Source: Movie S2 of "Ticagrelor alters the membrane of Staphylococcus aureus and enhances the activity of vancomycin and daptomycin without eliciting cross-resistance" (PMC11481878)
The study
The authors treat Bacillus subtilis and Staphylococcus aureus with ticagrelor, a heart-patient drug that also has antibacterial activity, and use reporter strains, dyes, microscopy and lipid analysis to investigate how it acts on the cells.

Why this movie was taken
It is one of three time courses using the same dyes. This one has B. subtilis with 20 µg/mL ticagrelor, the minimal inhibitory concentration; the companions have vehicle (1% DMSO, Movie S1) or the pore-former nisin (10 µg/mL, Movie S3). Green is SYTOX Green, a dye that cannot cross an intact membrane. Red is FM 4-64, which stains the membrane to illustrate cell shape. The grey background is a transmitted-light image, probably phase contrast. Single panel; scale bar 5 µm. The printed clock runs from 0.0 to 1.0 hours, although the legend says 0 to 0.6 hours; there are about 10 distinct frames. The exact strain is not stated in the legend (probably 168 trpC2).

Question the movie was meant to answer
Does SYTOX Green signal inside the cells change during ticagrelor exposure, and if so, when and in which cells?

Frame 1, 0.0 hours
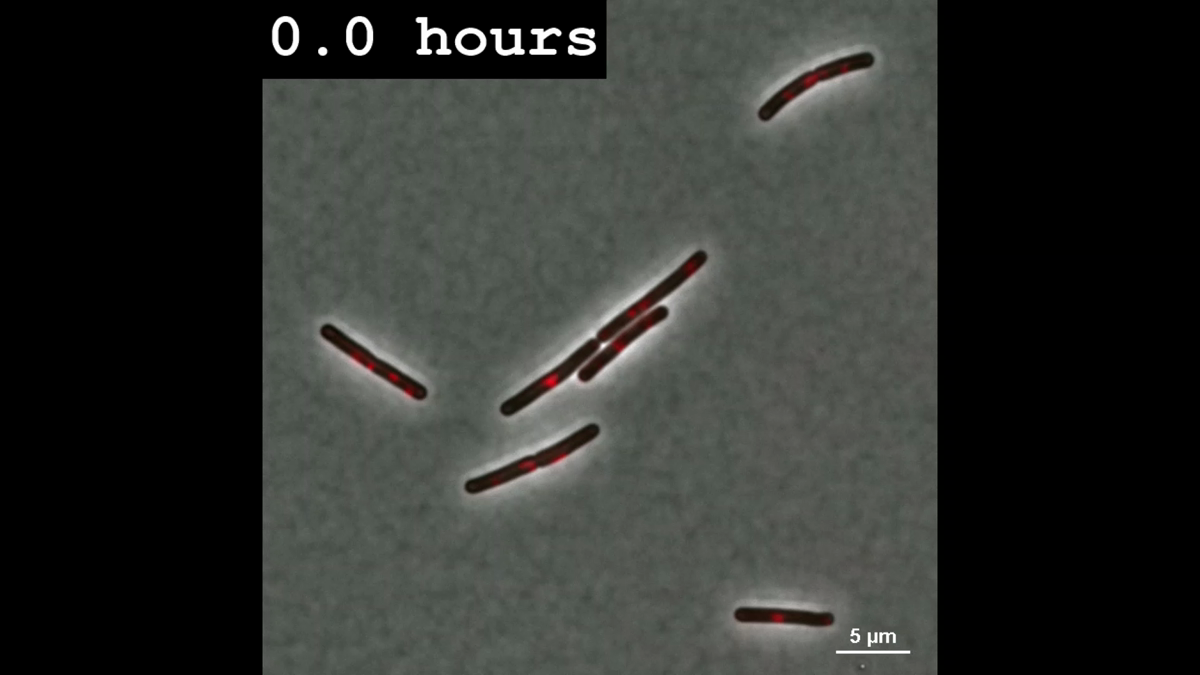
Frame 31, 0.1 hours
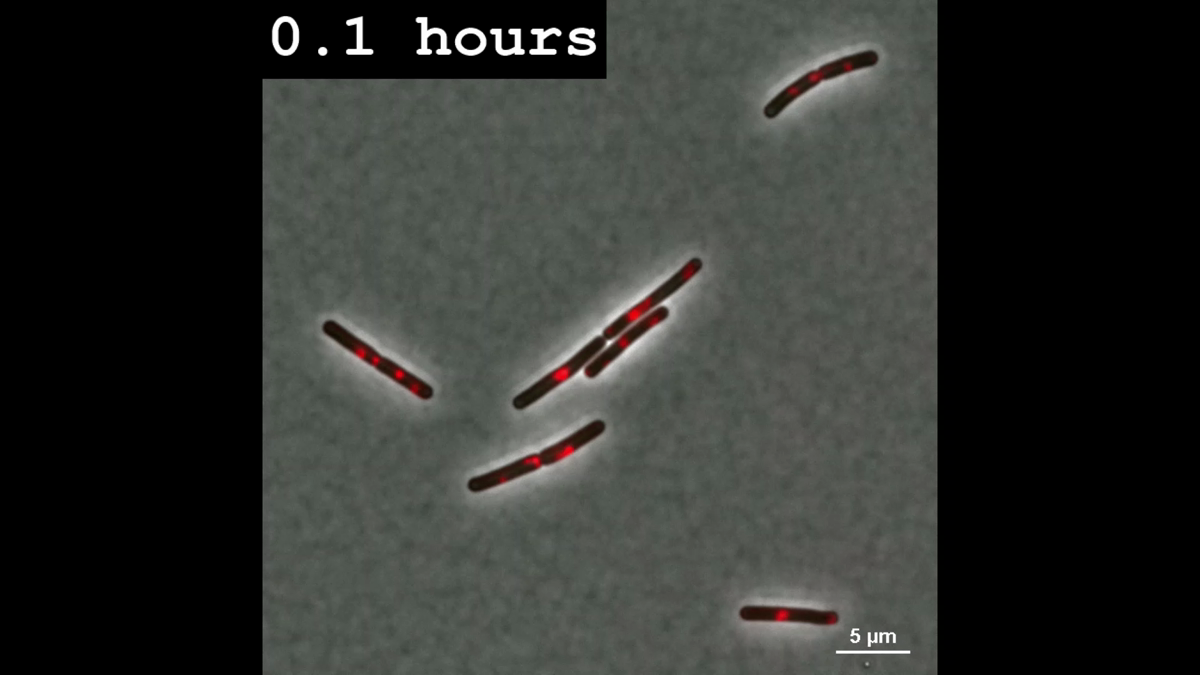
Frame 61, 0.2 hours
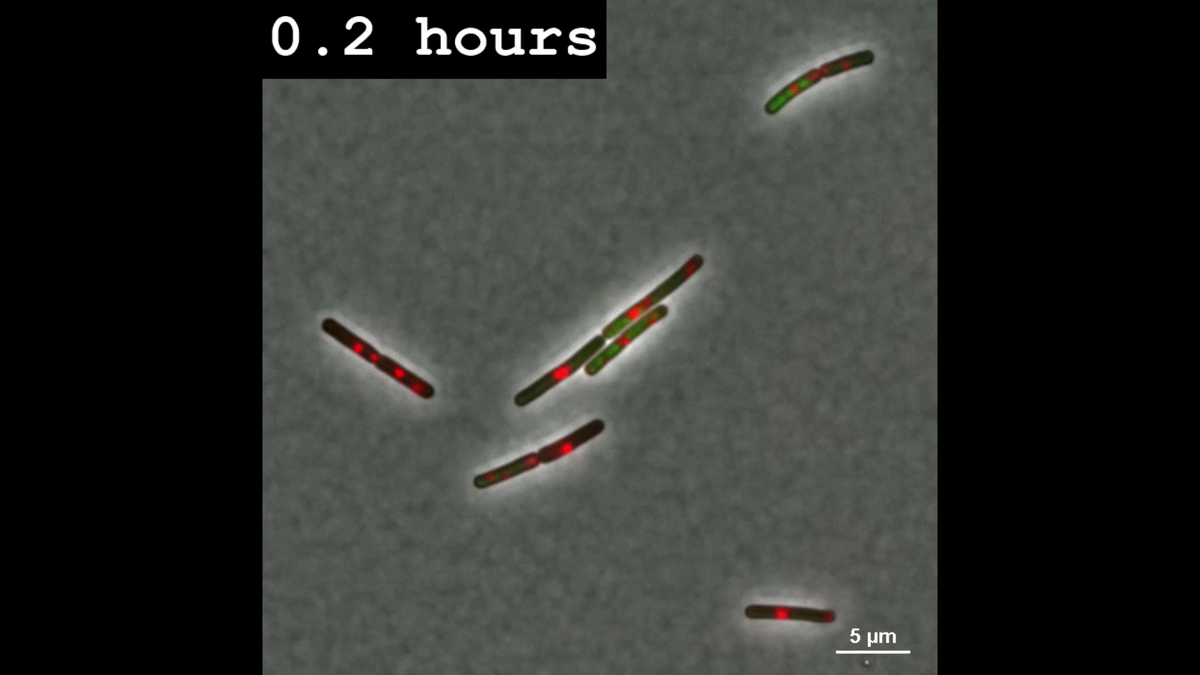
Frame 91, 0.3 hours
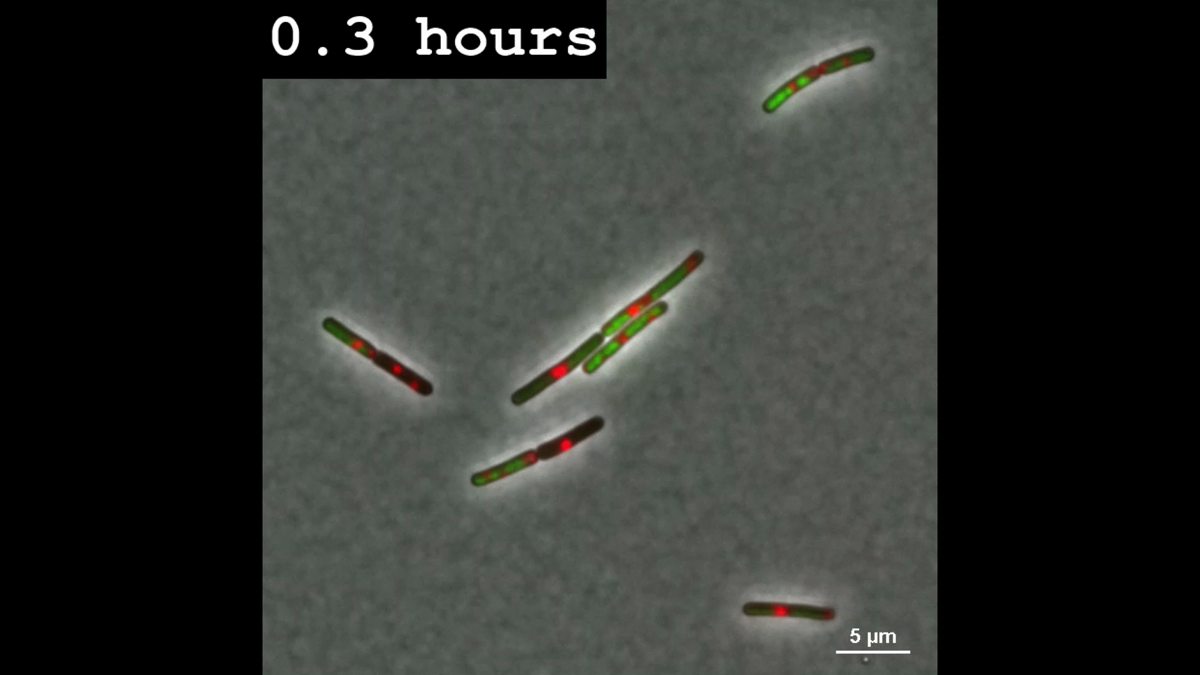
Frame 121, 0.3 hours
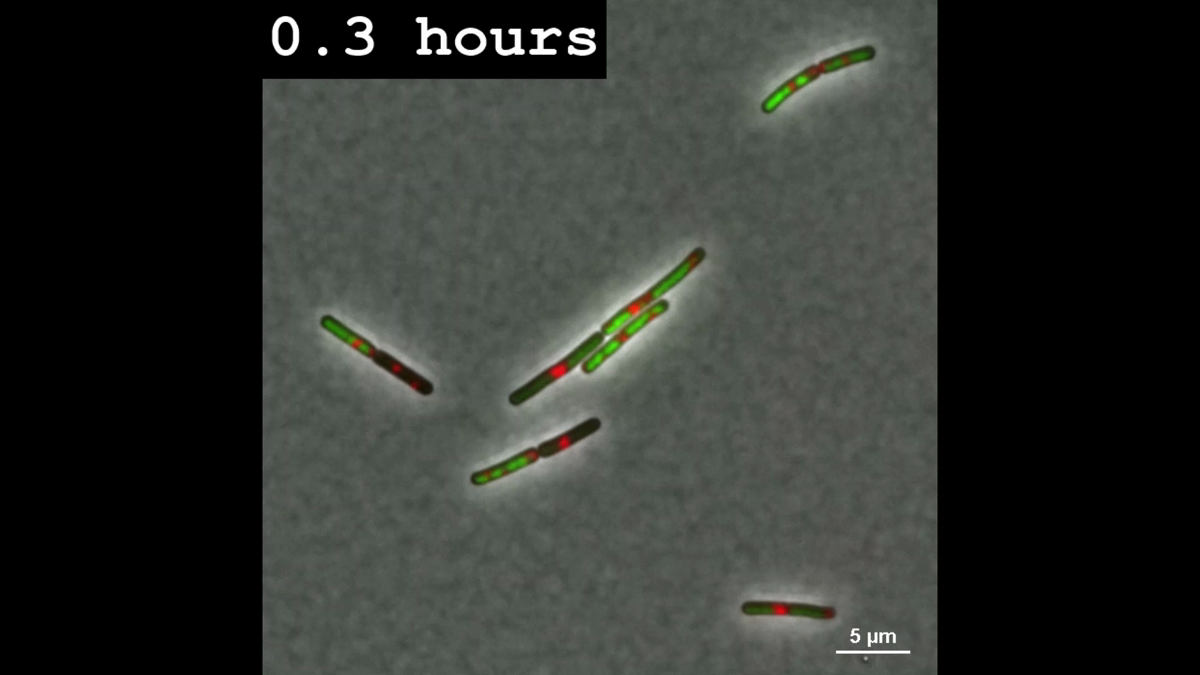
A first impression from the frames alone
Rods shorten one step before SYTOX enters, suggesting a small-solute leak before the larger breach. Seen: between 0.0 and 0.1 hours the chain shortens by about 9% and its neighbour by about 7%, with no SYTOX signal in either. The distance between the chain's main foci shrinks too. By 0.2 hours both contain dye. The left and lower pairs lengthen slightly over the same first interval, so this is not a field-wide scale or focus change. Known: B. subtilis wall is stretched by turgor, and ions can escape through defects too small for SYTOX. Inference: ticagrelor damage may have two stages, an ion or small-solute leak with turgor loss followed by dye-sized permeability. If so, SYTOX timing would overstate how long the cells remain functional.

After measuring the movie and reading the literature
Drugged bacterial rods shrink as dye starts entering
In this one movie, all ten Bacillus cell compartments on ticagrelor became about 5-11% shorter, and also thinner, close to the moment a DNA dye began to enter; in four of the ten the shrinkage was visible one picture before obvious dye, but a faint trace of dye may already have been there.

Growing Bacillus subtilis is held slightly stretched by turgor, so a rod that loses its osmolytes should recoil. This movie is consistent with that.

The order claimed by the first reader, small-solute leak first and dye-sized breach later, could not be tested: there are only twelve processed colour images 5-6 min apart, and no ion, potential or turgor signal. The one further check available came out partly against it. Away from the red foci, green had already risen by 2-4 grey levels in all four early-shrinking compartments, against -0.4 to 1.1 in three others. That is small beside the next step's 18-70 levels and only weakly shaped like later dye, but a trace of dye cannot be excluded.

The measurement itself holds. Between the first two images the central chain shortens by 8.8% and its neighbour by 7.3%, while the left and lower pairs lengthen. The chain's two membrane-dye foci move 9.8% closer. These rods also become 5-10% thinner, which argues against tilt; scale and focus are stable. Rods in the one vehicle field grow about 19% in the same interval.

All ten compartments shrink once, close to their own dye onset, and none only after filling. Four of ten, one of them marginal, are shorter one image before obvious dye; one more is possible; in five the events share an interval. Two of the four had not finished shrinking when dye arrived. Fits put dye onset 0.1-0.4 interval after the second image, but one range includes no delay.

Shrinkage with dye entry is seen; its cause is inferred. Turgor loss through membrane leakage is about 80% likely. A resolvably earlier leak is about one in three. The paper's bulk depolarisation, nearly complete within 6 min and present at doses that barely admit PI, makes it plausible, as does the nearly flat mean SYTOX to 5 min. Nisin cannot help, as dye is present from its first image.

The source reports shorter cells as a population average. In the parts examined it does not follow length in single cells against dye. Elsewhere this is familiar: Vibrio cholerae shortens 10-20% with SYTOX entry under a cathelicidin, credited to turgor loss, and E. coli under LL-37 likewise. What remains is a Gram-positive, small-molecule case from one movie.

Decisive test: images every 10-20 s, with raw SYTOX intensity and a potential or potassium reporter in the same rods.

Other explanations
1. A single breach, with slow SYTOX accumulation making dye obvious late (about 55% as to timing; it shares the turgor-loss cause). For: 5 of 10 compartments show both in one interval; green has risen 2-4 levels in all four leading ones at frame 31; linear back-extrapolation in the chain reaches about frame 31; processed colour display may clip weak signal. Against: at the next step's rate the trace equals only about 5-10% of an interval, and most of the shrinkage is then done in chain B and the neighbour.
2. Tilt or focus change (under 3%). Against: width falls too, edges stay sharp, only some cells respond. No z-stack exists.
3. Scale change, drift or splice (under 2%). Against: inter-cell distances constant while other cells lengthen.
4. Mounting or osmotic shift onto the 25% LB pad (about 7% as main cause). Against: vehicle rods grow 19% in the first interval and other ticagrelor compartments shrink later, with their own dye entry. Caveat: one vehicle field on another pad.
5. Division or separation misread as shortening (under 3%). Against: same end-to-end outline; focus spacing shrinks too.
6. Light damage with the dyes as a contributor (about 10%). Vehicle with the same dyes is unaffected; no dark ticagrelor control.

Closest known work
Nearest: PMC6737244 (opened): Vibrio cholerae with peptide B22 on agarose pads; SYTOX-positive cells shorten 10-20%, attributed to osmolyte leakage and turgor loss. Same: size, dye and reading. Differs: Gram-negative, a peptide, and no lead before dye in the passages read.
PMC5509375 (opened): E. coli with LL-37; mild shrinkage with outer-membrane permeabilisation, then further shrinkage correlating with SYTOX entry, 'presumably due to loss of osmolytes'. Same: per-cell link. Differs: Gram-negative, a peptide; early shrinkage goes with the outer membrane.
PMC8418109 (opened): E. coli walls contract about 10% on hyperosmotic shock; mechanics only.
PMC11481878 (source): bulk depolarisation and population length only.
Left as new: the same contraction in a Gram-positive rod under a small-molecule drug, per compartment, with a possible short lead in 4 of 10.
Not opened: a 2013 study of LL-37 on single B. subtilis cells, recalled from memory, not returned by the search; it could be closer.

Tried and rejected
Rejected as causes: scale change, drift, focus loss, tilt, splicing and tracing threshold. Rejected as evidence: phase darkness as a marker of the breach (changes small, colour-channel mixing, overall halo decline); nisin for order (dye at its first image); vehicle totals in a check (image border included; replaced by).
Went against the reading: the claim of a universal lead (only 4-5 of 10); the claim of strictly no dye, since foci-free green was up 2-4 levels in all four leading compartments; the onset fit for chain A, which allows zero delay. The positive control for the dye-pattern test was strong in most compartments (r 0.81-0.98 in six) but weaker in four (0.36-0.66), so it is not decisive there.

